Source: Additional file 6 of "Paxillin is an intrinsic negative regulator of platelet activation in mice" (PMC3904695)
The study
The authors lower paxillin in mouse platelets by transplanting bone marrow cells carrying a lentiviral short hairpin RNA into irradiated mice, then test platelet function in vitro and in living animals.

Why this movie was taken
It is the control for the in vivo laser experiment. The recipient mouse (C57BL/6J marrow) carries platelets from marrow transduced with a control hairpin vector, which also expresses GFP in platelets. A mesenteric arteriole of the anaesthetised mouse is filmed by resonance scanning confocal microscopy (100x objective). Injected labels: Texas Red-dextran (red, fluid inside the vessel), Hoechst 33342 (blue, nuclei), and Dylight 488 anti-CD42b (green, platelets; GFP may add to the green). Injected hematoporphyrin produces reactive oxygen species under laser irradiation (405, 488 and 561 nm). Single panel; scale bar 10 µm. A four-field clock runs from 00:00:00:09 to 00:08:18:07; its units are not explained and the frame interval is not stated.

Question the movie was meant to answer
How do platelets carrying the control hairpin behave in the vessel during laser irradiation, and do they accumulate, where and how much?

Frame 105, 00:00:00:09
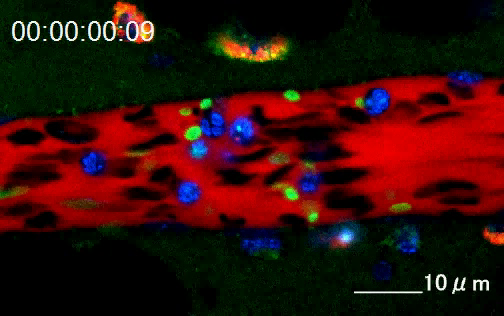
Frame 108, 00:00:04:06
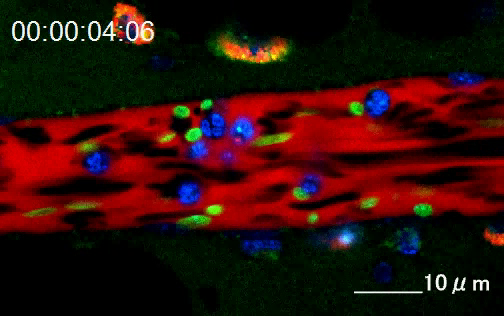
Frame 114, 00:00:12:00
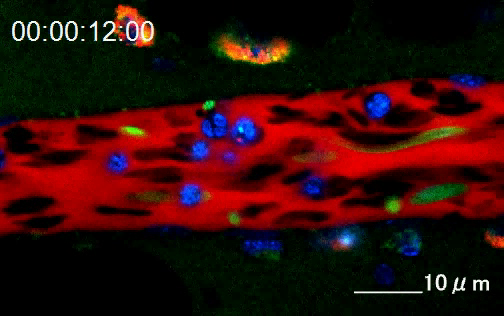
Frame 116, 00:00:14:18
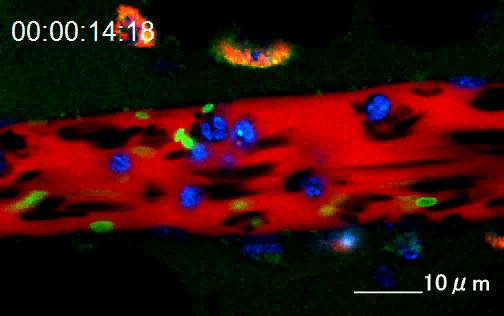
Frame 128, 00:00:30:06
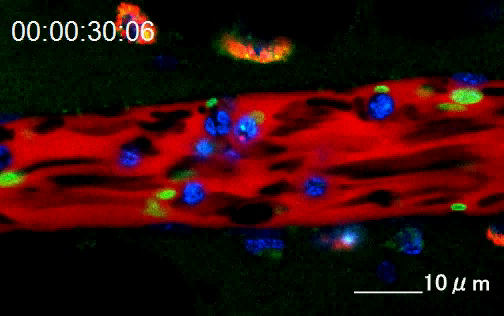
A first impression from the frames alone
The vessel called an arteriole behaves more like a venule: many leukocytes arrested from the first view, with others creeping and arresting later. Seen: five or more luminal nuclei hold station from the first frames. One more creeps in and stops early, and further nuclei reach both walls later. The wall looks thin, with few flat nuclei, no visible ring of muscle nuclei and no change in calibre. Established: leukocyte rolling, crawling and arrest occur mainly in venules and are sparse in unstimulated arterioles. Inference: the vessel may be venular, or the arteriolar endothelium was already strongly activated by surgery, irradiation and transplant, or the first light. Either would change the shear and adhesion molecules under which control and knockdown are compared.

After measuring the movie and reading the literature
White cells stuck in a supposed arteriole
In the one control movie, a vessel labelled an arteriole already holds about eight stuck or creeping white blood cells when filming starts and about twelve by the end, which is usual for a small vein or an inflamed vessel, but the movie cannot show which it is.

Not testable with what is available: whether this vessel is a venule. No branch, wall stain, no-light recording or valid pulsatility test exists, and the one partial test, flow speed, leans against a venule.

White blood cells normally stick to the walls of small veins (venules) and rarely to arterioles. The first reader noticed that the control vessel, called an arteriole, is full of stationary nuclei. That observation holds in this one vessel. After drift correction, 7 of 8 rounded luminal nuclei present in the first frames stay put; six of them move 1.2 µm or less in about 495 s. The eighth creeps 7.9 µm and stops. Four more tracks begin later; three move 3.8-5.1 µm, and one may only have come into focus. That makes 11-12 in 74 µm of vessel. Several nuclei are lobed with dark cytoplasm, as leukocytes are. The first eight cannot be a response to the filmed light, although exposure before recording is unknown.

The knockdown vessel shows the same behaviour weakly: one leukocyte creeps about 21 µm in 46 s, slows and stays, and another passes late. Starting load is about 8 against 1, and calibre about 19 against 15 µm. This is one vessel per group.

For a venule: leukocyte density, a thin wall, no muscle nuclei visible by eye, and marker-verified work restricting adhesion to venules. Against: wall muscle was not stained; stimulated arterioles can hold leukocytes; and these mice had irradiation, transplantation and photosensitiser. Moving cells look stretched, most at the centre (26.5 against 17.7 px), an effect already used to estimate blood speed. With an assumed line time this gives roughly 0.8-1.7 mm/s, above the published ear-skin venule limit. Central stretch also changed over the movie. My estimate for this vessel is 50% venule, 40% activated arteriole, 10% capillary or intermediate.

Figure 6A shows these nuclei at 0 s and 500 s without comment. The paper says 'mesenteric capillaries' in Results and 'mesenteric arterioles' in legends, and I found no vessel selection criterion in the passages read. The published comparison rests on 40 vessels per group, so one example does not overturn it.

The adhesion itself is textbook. What remains is a caution: vessel identity and leukocyte load should be matched when thrombus areas are compared. A branch trace, muscle staining and a no-light recording in irradiated mice would settle it.

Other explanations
1. True arteriole with endothelium already activated by surgery, 9.5 Gy irradiation and transplant, or light before recording: about 40%. For: arteriolar adhesion occurs when stimulated (PMC2222733); the conditional flow speed suits it; the knockdown vessel under the same protocol also holds a leukocyte. Against: arteriolar counts in that paper were small. No unirradiated or no-light control exists.
2. Wide capillary or pre-venular segment, as the Results wording suggests: about 10%. Against: about 19 µm calibre with several red cells abreast.
3. Rounded nuclei are wall cells seen en face: unlikely for most. Four of about 12 move downstream and several are lobed with dark cytoplasm. Up to two dim or stationary ones (x 228, x 230) could be wall cells or nuclei coming into focus.
4. Laser-induced recruitment explains everything: rejected for the 8 present in the first frames unless light was given before the clock began. Possible for the 3-4 later ones.

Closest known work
Nearest: PMC5438556 (opened): adhesion and rolling restricted to venules, with little or none in arterioles and capillaries. Same rule; there vessel type was verified by a marker, here it is not. Nothing biological is left as new; only the doubt about this vessel's label.
PMC2222733 (opened): in stimulated mouse cremaster, leukocyte contact rises in arterioles and capillaries too, most in venules. It supports the rival; different tissue and stimulus.
PMC8913794 (opened): laser thrombosis in mesenteric veins chosen by stated criteria. Same kind of injury, far larger veins (300-700 µm).
PMC6048163 (opened): vessel type and speed from red-cell distortion by the scan. Same optical effect that I used; ear skin.
The method paper cited as reference 26 could not be identified or opened; my two guesses at identifiers were not in the collection.

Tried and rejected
Pulsatility: red-channel correlation length in four windows showed no shared rhythm, but sampling is 1.3 s and there was no positive control, so it does not count for a venule. Flow speed from streaks came out above the ear-skin venule limit, against the venule reading, though it rests on assumed scan settings. The reading with flow faster than the scan would give still higher speeds (about 3-4 mm/s); it is disfavoured because the longest streaks are at the centre rather than off axis. Median streak length at the centre also changed with time (21.7 to 35.8 px), so one speed does not describe the movie. The numerical scan-axis test was not decisive, especially in the knockdown movie. Automatic nuclear counts late in the knockdown movie were rejected because thrombus signal enters the blue channel. Many decoded frames are near-duplicates (about 241-244 of 385 counted as distinct); this does not affect positions.

